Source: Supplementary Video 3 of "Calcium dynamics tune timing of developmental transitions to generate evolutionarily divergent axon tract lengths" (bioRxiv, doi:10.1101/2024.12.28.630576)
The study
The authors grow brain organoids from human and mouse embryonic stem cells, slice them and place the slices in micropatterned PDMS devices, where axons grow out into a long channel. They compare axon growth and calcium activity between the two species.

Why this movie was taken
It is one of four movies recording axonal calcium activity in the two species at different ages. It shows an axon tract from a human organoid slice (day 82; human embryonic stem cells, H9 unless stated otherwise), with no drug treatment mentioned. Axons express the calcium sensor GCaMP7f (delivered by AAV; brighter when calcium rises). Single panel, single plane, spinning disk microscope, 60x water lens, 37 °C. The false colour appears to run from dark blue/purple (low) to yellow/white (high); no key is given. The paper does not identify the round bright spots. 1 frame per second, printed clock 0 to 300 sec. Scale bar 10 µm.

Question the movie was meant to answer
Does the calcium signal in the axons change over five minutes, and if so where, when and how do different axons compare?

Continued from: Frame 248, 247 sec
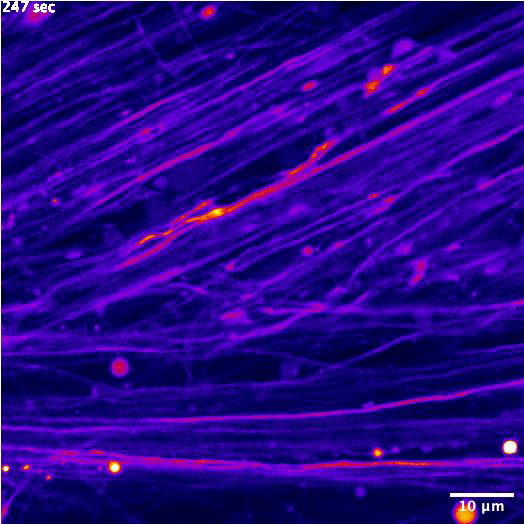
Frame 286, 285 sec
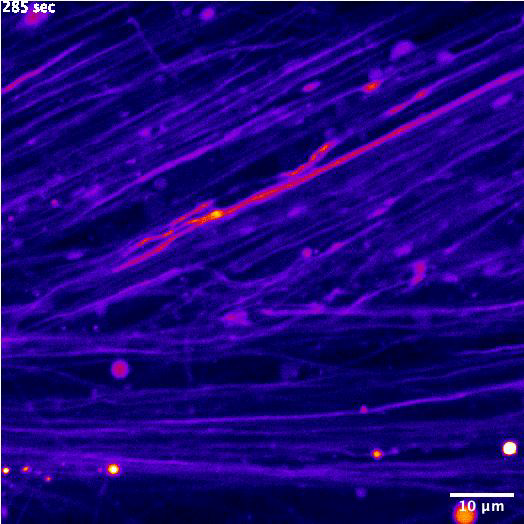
After four bursts, the tract is back to separate firing, with no shared rise from 253 to 285 sec. Most axons return to a low level, so closely spaced bursts leave no lasting calcium load in them; one end of the lowest bundle is slower, staying raised to about 262 sec.

Single axons discharge in turn. The straight central axon is raised along its length at 252 to 253 sec, then goes back to small repeated transients. A thin upper-bundle fibre is lit at 253, 257, 266, 271 and 281 sec, showing repeated firing. A lowest-bundle axon lights across the field, over 80 µm, from 267 to 273 sec and is dim by 276 sec, another event of about seven seconds like those at 96 and 193 sec. The horizontal axon with the end swelling discharges at 264, 269, 274, 278 and 284 sec. A fibre in the upper corner is raised from 279 sec and still at 285 sec; it runs about 5 µm below the uppermost-corner axon, which stays silent.

The small swelling that lit at 247 sec has faded by 253 sec, brightens again in the same place at 271 to 273 sec and fades again, each time with its thin fibre. That excludes passing cargo as the main cause and points to spikes in that axon.

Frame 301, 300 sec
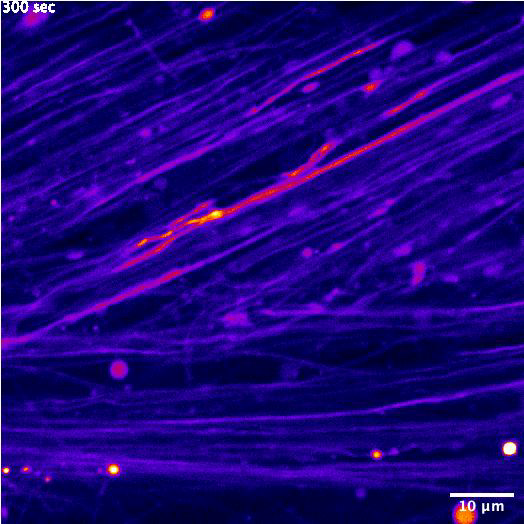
Neurons in the slice keep firing separately to the end. At 300 sec a thin upper-bundle fibre and the lower oblique axon are raised together, but the long upper-bundle and mid-tract axons that led earlier bursts remain at rest and the tract as a whole hardly brightens. Two axons active at once are no evidence of a fifth network burst, although the recording ends too soon to see what follows.

Before that, the upper-corner fibre has cleared calcium by 289 sec. The small upper-bundle swelling and its fibre flash at 286 to 288 sec. The thin upper-bundle fibre lights along about 25 µm at 290 sec and is dim by 292 sec, so its rise at 300 sec is a second discharge. The horizontal axon with the end swelling rises at 287, 294 and 298 sec. The lower oblique axon begins to rise only at 299 sec.

The wavy central stretch jumps at 293 sec to its highest level in the movie by 294 sec, and the short upper-bundle stretch brightens in the same second; both ease together by 300 sec. This revives my suggestion that they are one axon. However, the short stretch cycled many times between the second and third bursts while the wavy stretch stayed flat, so occasional shared firing of two axons seems likelier.

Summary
Neurons in the human organoid slice send spikes down this axon tract. Calcium presumably enters through voltage-gated channels and is then cleared; GCaMP7f lengthens brief events only by tenths of a second in other axons (PMC12045362), so rises lasting several seconds probably reflect spike trains. The cell bodies and spikes themselves are not seen.

The neurons alternate between two modes. In shared bursts, probably driven by recurrent excitation in the slice, about half of the field brightens within one second. Exactly four onsets occur, at 14, 115, 222 and 239 sec. The movie opens on the falling phase of what was probably another burst; at 300 sec only a few axons are raised. Three bursts clear in 6 to 8 seconds, but the third comes in two waves, peaking at 223 to 224 and 229 sec, and lasts about 11. Between bursts, each axon has its own pattern. The horizontal axon discharges for one or two seconds, typically every 4 seconds, in runs with rests. The straight central axon gives small transients every few seconds. A lowest-bundle axon fires for about seven seconds around 96, 194 and 271 sec. Most axons return to low calcium after each burst, so the network keeps its ability to fire throughout.

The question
Yes, axonal calcium changes repeatedly, both across the tract and in single axons. The frame pairs at 13–14, 114–115, 221–222 and 238–239 sec show the shared rises; 3, 30, 96 and 271 sec show axons lit alone. Axons differ in size, timing, duration and rhythm: the long upper-bundle axon usually peaks early, the lowest-bundle axon usually stays raised late, and the wavy central stretch fluctuates from a bright baseline.

The movie answers this partly. When and where are clear; spike number, conduction direction and cause are not. A human day-69 tract filmed in the same study shows no such abrupt tract-wide jump, but one movie per age cannot show that age is the reason. Some bright round bodies held steady across burst onsets but dimmed smoothly to less than half their display brightness over five minutes, so bleaching or focus drift may affect slow declines.

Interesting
First, axons tend to keep their place in the burst, early in the upper bundle and late in the lowest: the long upper-bundle axon was already rising at 13 sec, although the lowest bundle led at 221 sec. This could reflect stable recruitment order or different calcium clearance. I am moderately sure of the pattern, less of the cause. Imaging slice and tract together at 50 Hz or more, with electrode recording, would separate these.

Second, some oval swellings flash far more strongly than their axons (for example 122–132, 161–167, 247 and 272 sec). In two of them the thin attached fibre rises and falls in step, so the swellings probably amplify axonal spikes rather than release calcium on their own. My confidence is moderate for those two and low for the upper-bundle swelling that stayed bright for ten seconds. A calcium-insensitive second label and blocking ER release would test this.

Third, burst intervals are 101, 107 and then 17 seconds, and the third burst re-ignites after about five seconds, so recovery can be quick and the fourth burst is as large as the others. The horizontal axon, active just before 239 sec, joined strongly only at 241 sec, perhaps because its neuron was still recovering. In networks grown from dissociated human organoid cells, blocking non-NMDA glutamate receptors stops synchronized bursts (PMC6739638), so excitatory transmission is a likely driver, but it is not tested here. With so few bursts, confidence is low. Hour-long recordings, CNQX, and paired stimulation of the slice at varied intervals would show the mechanism and the recovery time.

